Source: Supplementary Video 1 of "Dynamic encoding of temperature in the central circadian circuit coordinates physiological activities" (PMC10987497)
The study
The authors image circadian clock neurons in living adult Drosophila by two-photon microscopy while a Peltier-driven metal plate changes the temperature of the saline and surrounding air. They ask how the clock circuit handles temperature and how this relates to movement and sleep.

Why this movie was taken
It records neuronal calcium and walking together in a head-fixed fly on an air-supported ball, at night according to the text. Top left: the ball. Top right: pseudocolour GCaMP6s (calcium sensor), probably Clk856-GAL4 > UAS-GCaMP6s, which labels most dorsal clock neurons; in the matching figure, white arrows mark the DN1a neurons. Other panels plot temperature, velocity and 'DN1a > GCaMP'. The text cites this video for cooling (24 to 18 °C in the matching figure) and Video 2 for heating (22 to 30 °C), but two processing dates and differing panels suggest this file may join two recordings. Trace colours probably mark warmer (red) and cooler (blue) periods. No clock or scale bar is visible in the frames seen.

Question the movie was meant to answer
Do calcium signals in these neurons and the fly's walking change when temperature changes, and if so, how?

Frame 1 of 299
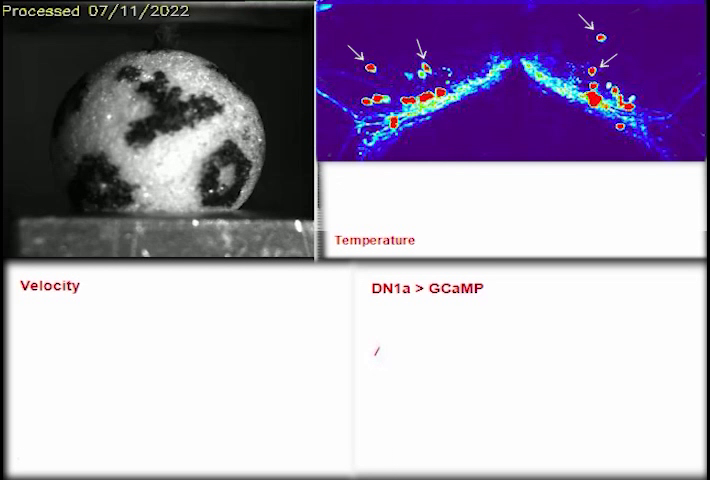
The system is the dorsal clock circuit of a living adult fly: neurons that carry the molecular clock and use daily changes in excitability to help time sleep and activity. Four arrowed cell bodies, two per hemisphere, match the paired DN1a neurons; the denser clusters below them are probably mostly DN1p cells. Their neurites form two bands converging on the midline of the dorsal brain, where clock neurons exchange signals and meet sleep and locomotor pathways. GCaMP6s brightens as cytosolic calcium rises, so it reports spiking and synaptic input slowly and indirectly.

Temperature can reach these cells through peripheral thermoreceptors in the antennae and elsewhere. In earlier work, cold-sensing projection neurons contact DN1a and cold inhibits them, while DN1p cells also respond to temperature. The experiment will test whether such signals appear while the tethered fly turns the ball by walking.

At the start, the arrowed cells sit near the top of the display scale, consistent with substantial baseline calcium, although sensor level and scaling also set this brightness. The DN1a trace has only just begun, apparently in the warmer phase, with no velocity or temperature record yet. One still image cannot show whether the fly is walking or resting.

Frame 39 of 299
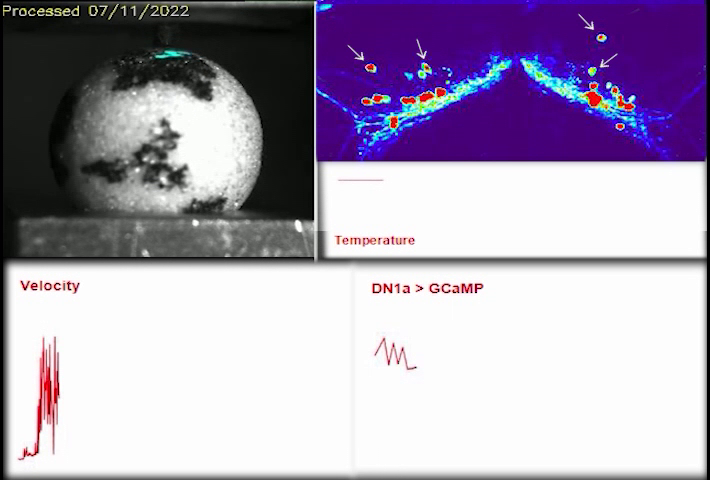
The fly goes from near-stillness into a vigorous walking bout while temperature holds flat, so this bout is self-generated or driven by something other than a thermal change. The ball barely moves until about frame 20, matching small twitches in velocity, then turns through new patterns as velocity jumps and stays high but jagged. Descending commands from the brain have presumably engaged the leg circuits of the ventral nerve cord.

DN1a calcium does not follow that switch. The trace swings up and down from before the bout, then settles only slightly below its earlier troughs. The arrowed cell nearest the DN1p cluster in one hemisphere dims steadily, but it starts about ten frames before the bout, so walking did not set this off; spontaneous fluctuation or a slow focus shift is more likely. The other arrowed cells fluctuate without a lasting change, and the neurite bands look largely unchanged. Walking at steady warmth therefore brings no clear, shared DN1a response, a useful baseline for judging any later change with temperature.

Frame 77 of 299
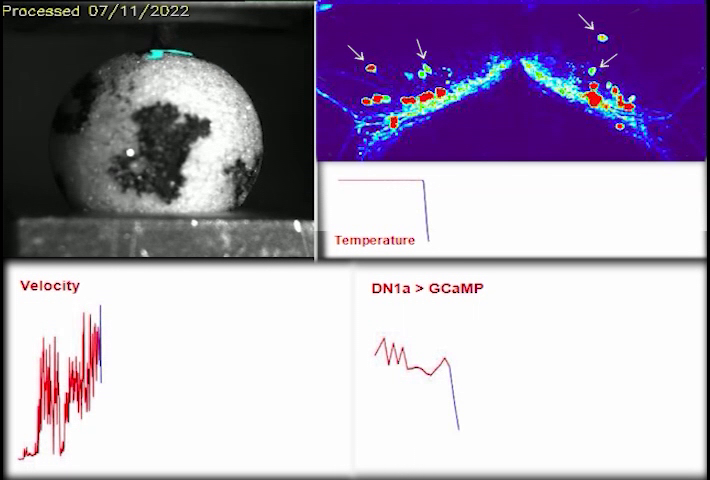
DN1a calcium now falls steeply as the fly is cooled, the first clear thermal response here. During steady warmth and renewed walking, the signal dips slightly and partly recovers; then it plunges well below all its earlier troughs. Its cooling segment starts before the temperature trace drops, but the plotted panels seem imperfectly synchronized, so this lead is not evidence of anticipation.

Several arrowed DN1a cells dim in both hemispheres, to different degrees, while the presumed DN1p clusters and neurite bands stay bright. That selectivity argues against a global loss of focus or a simple temperature effect on GCaMP6s. Cold-activated thermosensory pathways probably inhibit DN1a, reducing firing and calcium entry, as earlier work would predict.

The fly pauses almost completely just after the previous frame, then resumes walking and speeds up before cooling. It is still walking at cooling onset, so the calcium fall precedes any clear halt in locomotion; a slower behavioural effect remains possible.

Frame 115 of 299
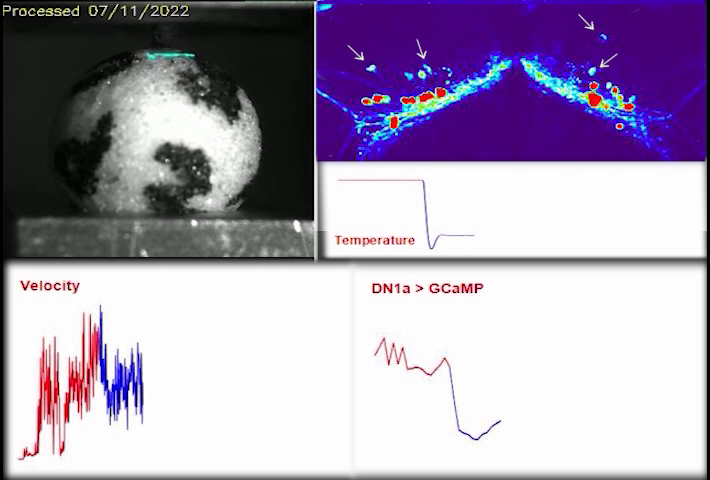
The fly stops walking just as temperature reaches its cold minimum: the ball halts at about frame 79 and stays still until about frame 106, when walking resumes in steady cold. This pause follows the start of the DN1a fall, so a brief arrest triggered by cooling is possible, but a shorter pause also occurred in steady warmth. Velocity drops only to an intermediate, jagged level and does not show the halt, so it is a poor guide here.

DN1a calcium bottoms out near frame 93, then begins a partial recovery. Temperature overshoots its cold target, rebounds and is flat by about frame 88, so the rebound probably did not drive the climb. The projection neurons that carry cold to DN1a (PMC11611155) are described elsewhere as non-adapting (PMC10624821), so DN1a excitability or other inputs are likelier to be adjusting.

All four arrowed cells end dimmer than before; one outlying cell brightens again soon after walking resumes, while the opposite one stays faint. One unarrowed cell in a DN1p cluster also dims progressively and the neurite bands dim slightly, while neighbouring cells hold steady. Cold thus seems to reach more of the dorsal network than DN1a, without a general loss of focus.

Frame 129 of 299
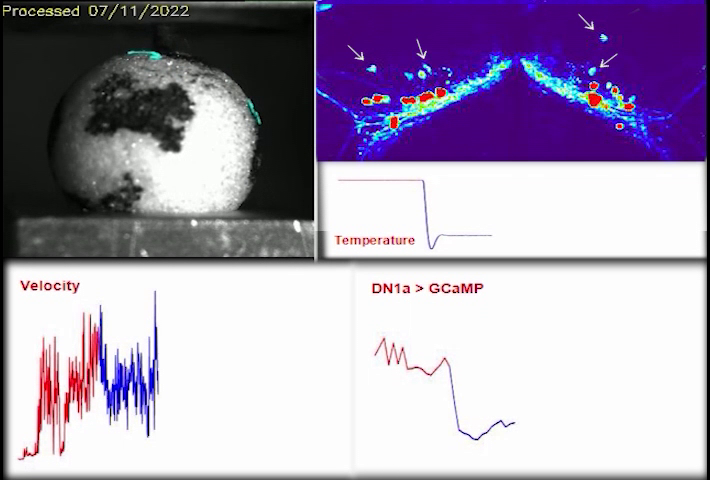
DN1a calcium pauses in its recovery and stays low while temperature is flat. The trace rises a little, dips and regains part of the loss, a wobble no larger than the swings seen in warmth. The interval is too short to tell a new, lower set point from a pause in a longer recovery. Either would fit cold-sensing neurons that keep firing and hold DN1a partly inhibited. Three arrowed cells stay dim, and the faint outlying one brightens clearly. The unarrowed cell in the DN1p cluster stays dim, while its neighbours and the neurite bands hold steady.

The fly meanwhile keeps walking. The ball turns through new patterns, and velocity stays jagged around its intermediate level before a brief surge to the highest value so far. DN1a calcium shows no matching jump. Low DN1a activity therefore does not prevent vigorous walking here, and momentary speed is probably set by other circuits, though GCaMP6s and the coarse trace could miss rapid coupling.

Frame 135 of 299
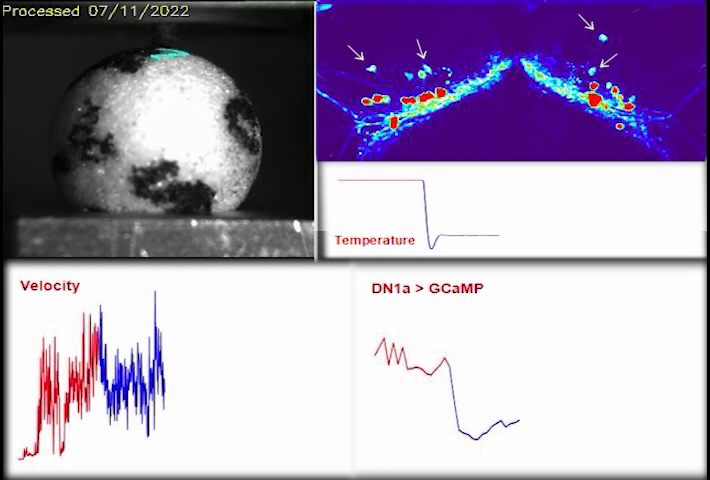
The walking surge proves brief: the fly drops back to its earlier cold-phase pace and keeps walking. Velocity falls from its peak through a few smaller spikes to the intermediate, jagged level, and the ball keeps turning to new faces at an uneven pace. Such bursts and lulls at steady temperature probably come from the fly's own locomotor circuits, since no new thermal input accompanies them.

DN1a calcium edges up only slightly, close to its level before the last small dip and still far below warm values. No clear rise or fall follows the surge, which now makes a delayed GCaMP6s response less likely, although the coarse trace could still hide a small one. The outlying arrowed cell looks a little brighter and more compact, but brain movement could do this. The other arrowed cells change little, and the unarrowed cell in the DN1p cluster remains dim beside steady neighbours. This fits persistent, partly relieved cold inhibition of DN1a.

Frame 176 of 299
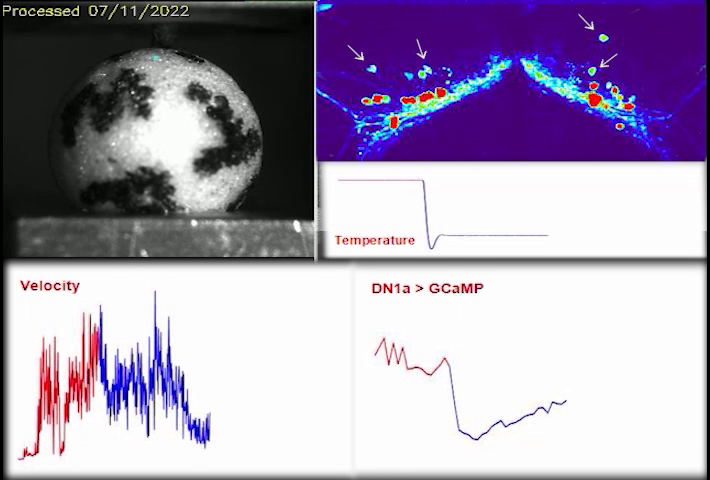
The fly stops walking while still cold, even as its DN1a neurons keep regaining calcium. The ball turns for the first half of the interval, then comes to rest at about frame 155 and stays there. Velocity falls through diminishing bursts to its lowest cold-phase level, but remains jagged above the initial near-zero; small leg movements, tracking noise or imperfect synchrony could explain the difference.

DN1a calcium climbs slowly, with small dips, until nearly half the cooling-induced loss is recovered, so the earlier levelling was a pause in a longer recovery. Temperature is flat, so the DN1a response to cold is adapting; since the known cold projection neurons are described as non-adapting (PMC10624821), the adjustment probably lies in DN1a or its other inputs. The arrowed pair in one hemisphere brightens somewhat, while the opposite pair changes little. The unarrowed DN1p-cluster cell stays dim, so recovery is not shared by every cold-affected cell.

The climb starts before the halt and continues through it, so stopping did not trigger it. The halt could be a delayed cold effect or a spontaneous rest; this short immobility cannot establish sleep.

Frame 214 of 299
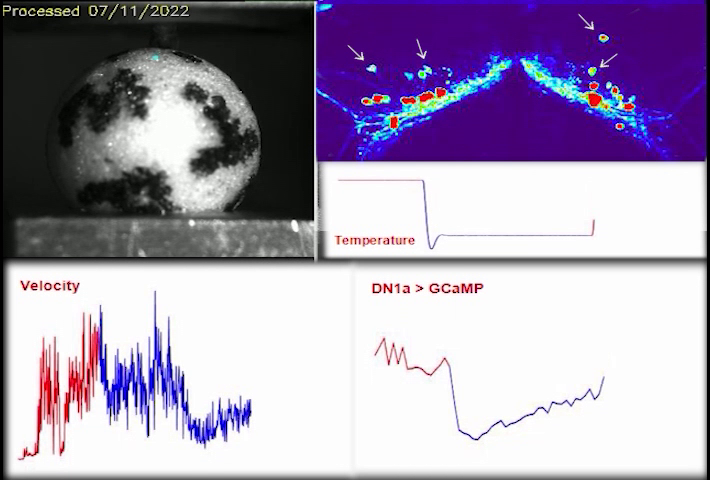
The fly stays at rest in the cold while its DN1a neurons keep regaining calcium, and the recovery speeds up around the start of rewarming. The trace first climbs gradually through small dips at flat temperature, so the DN1a response to steady cold continues to adapt. Its last segment rises much more steeply, almost to the lowest trough of the warm phase, and is drawn about three frames before temperature turns upward. Rewarming probably silences cold-activated inputs and releases DN1a from the remaining inhibition. That segment is still marked as cold and slightly early, though, so with imperfect synchrony a spontaneous upswing remains possible.

The outlying arrowed cell brightens most and its partner rises slightly, while the opposite pair and neurite bands change little, so the early rise is uneven between DN1a cells. The cold-dimmed cell in the DN1p cluster stays dim through frame 214.

The ball shows no clear turn, yet velocity creeps up from its low. The two measures disagree, so I cannot call this renewed walking. Rising DN1a calcium has not visibly roused the fly so far.

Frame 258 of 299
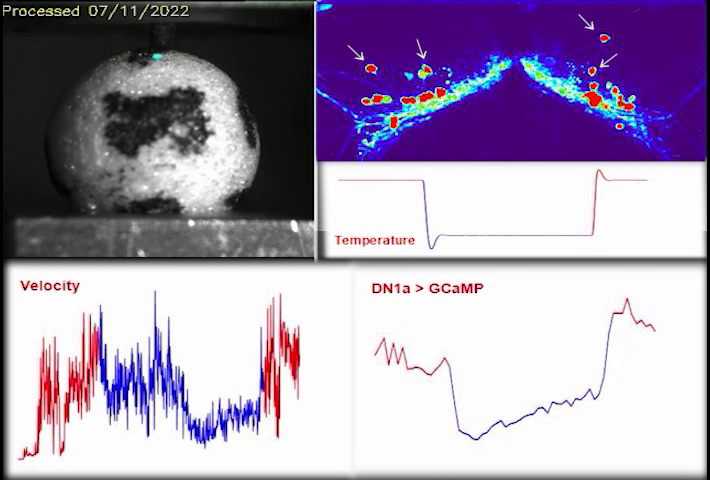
Rewarming drives DN1a calcium up steeply, past its original warm level, so the cold inhibition has been lifted and something extra briefly added. All four arrowed cells brighten within a few frames of the temperature rise, making the spontaneous upswing I left open last time unlikely. Temperature overshoots and settles at its starting warmth; the DN1a trace plateaus, peaks and sags, but still ends slightly above its earlier warm swings. Loss of cold-driven inhibition probably explains the rise, while rebound excitability or a warming-activated input could explain the excess.

The rise is not confined to DN1a. The cold-dimmed cell in one DN1p cluster returns abruptly to its warm brightness, and an unarrowed cell beside an arrowed one brightens too. The neurite bands and other unsaturated cells change little, arguing against a general sensor effect; most DN1p cells sit at the top of the display scale, so further rises could be hidden.

The fly also resumes walking: the ball, still when calcium is already climbing, turns through new faces from about frame 222 as velocity jumps. That order permits DN1a to promote arousal, but warmth could act through other pathways. The ball stops again at about frame 243 while velocity stays high, so how long the walking lasts is uncertain.

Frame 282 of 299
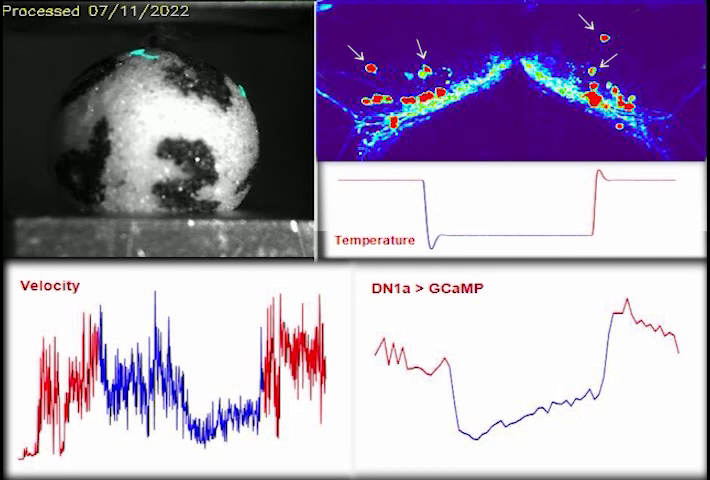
DN1a calcium loses its rewarming overshoot and sinks back into its original warm range while temperature stays flat. The excess was therefore transient: the neurons seem to respond to the warming step, or rebound from cold inhibition, and then adapt. The decline is stepwise and ends with a sharper drop. The arrowed cell nearest the DN1p cluster in one hemisphere dims most, while the other arrowed cells change little, so adaptation may be uneven, or this one cell may have shifted in focus. A few unsaturated cells at the edges of the DN1p clusters brighten meanwhile, so the decline is not a general loss of signal; the neurite bands look largely unchanged.

The fly holds still on the ball until about frame 273, then walks again, turning the ball to new faces. Calcium is already falling before this bout, so a fresh DN1a rise did not start it. The final drop comes a few frames after walking begins, but a single coincidence is too little to show coupling. Velocity stays high even while the ball is still, so those panels remain poorly matched.

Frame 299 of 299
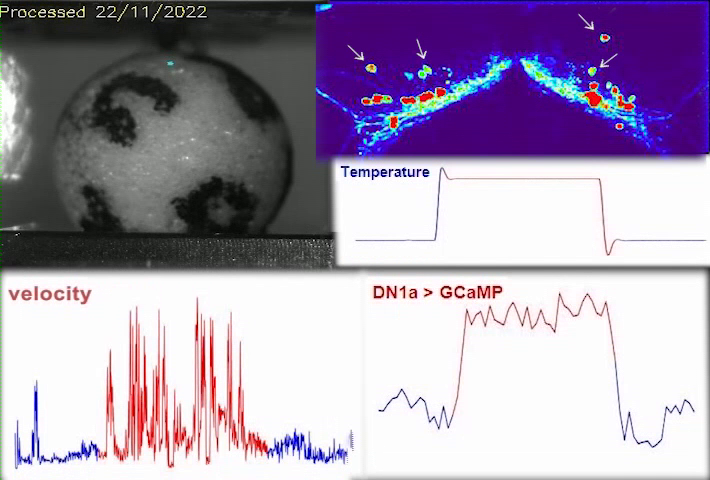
In the cooling recording, DN1a calcium keeps falling at steady warmth to about its lowest pre-cooling level, so adaptation removes the whole rewarming excess. All four arrowed cells dim by its end, while the neurite bands and the warm-restored cell in the DN1p cluster stay bright. The fly walks, slows almost to a pause and walks again during this decline, with no matching DN1a swing.

The last frame alone shows a finished heating experiment, probably the 22 to 30 °C one. There, DN1a calcium climbs steeply with warming, stays on a jagged plateau while warm, and collapses on return to cool, dipping below baseline before recovering. DN1a thus appears to follow temperature in both directions. The sustained plateau suggests lasting warm excitation or continued relief from inhibition, unlike the earlier overshoot; the dip and recovery resemble the cold adaptation seen before.

Velocity bursts cluster in the warm period. They end before the DN1a trace falls, but with loosely synchronized panels this cannot show that walking stops while DN1a is still active. The brain view is carried over from the cooling recording, so its arrowed cells say nothing about the response to heating.

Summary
DN1a clock neurons appear to carry a temperature signal into the dorsal clock network, where it could influence activity and sleep. No clock is visible, so times are frame numbers. In steady warmth (frames 1 to 39), DN1a calcium fluctuated while the fly switched from near-stillness to walking. Cooling drove calcium down steeply from about frame 71, probably through cold-activated inhibition, to a minimum near frame 93; nearly half the loss was regained by frame 176 at constant cold. The fly walked through cooling onset, halted as temperature reached its minimum (about frames 79 to 105), walked in the cold until about frame 154, then stopped. Rewarming began near frame 213; calcium overshot its earlier warm level and the fly walked again (frames 222 to 242 and from 273). The overshoot decayed by frame 298. Frame 299 is a single image of a finished heating record, with the cooling recording's brain view: calcium stays high during warmth, then dips below baseline on cooling. The response is not exclusive to DN1a: at least one cell in a DN1p cluster dimmed throughout the cold and recovered on rewarming. Many other cluster cells saturate the display, so their responses are unknown.

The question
For DN1a calcium, the answer is yes: it falls with cooling (frames 71 to 93), rises with rewarming (frames 210 to 236) and, in the second record, rises with heating and falls on return to cool (frame 299). For walking, the answer is partial. The ball halted briefly as cooling finished, moved again in the cold, stopped from frame 155 and moved again soon after rewarming. In the heating record, velocity bursts cluster in warmth. However, the fly also started walking at constant temperature (frame 20), and ball and velocity panels disagree during two rests (frames 79 to 105 and 243 to 272). One cooling record and one heating trace, without manipulation of DN1a, cannot show that these neurons cause the change in walking.

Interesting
First, DN1a calcium recovers slowly during constant cold (frames 93 to 209), while the affected DN1p-cluster cell keeps fading and then stays dim. The known cold projection neurons are described as non-adapting (PMC10624821), so compensation in DN1a or its other inputs seems likelier than a fading cold signal. I am fairly confident of the recovery, not its cause. Imaging those projection neurons alongside DN1a voltage would separate these.

Second, calcium overshoots after rewarming (frame 236), dips below baseline after heating ends, yet stays high throughout warmth (frame 299). DN1a may combine a response to temperature change with a sustained warm signal. The temperature itself also overshoots and undershoots, so confidence is moderate. Slow ramps without overshoot, with cold or warm receptors silenced, would test this.

Third, DN1a calcium and walking separate: the fly walks vigorously when calcium is low (frame 129) and rests with calcium above its earlier warm swings (frames 243 to 258). DN1a may bias arousal rather than drive steps. Confidence is low to moderate because synchrony is uncertain. Optogenetically activating or silencing DN1a at fixed temperature, with synchronized tracking, would test it.

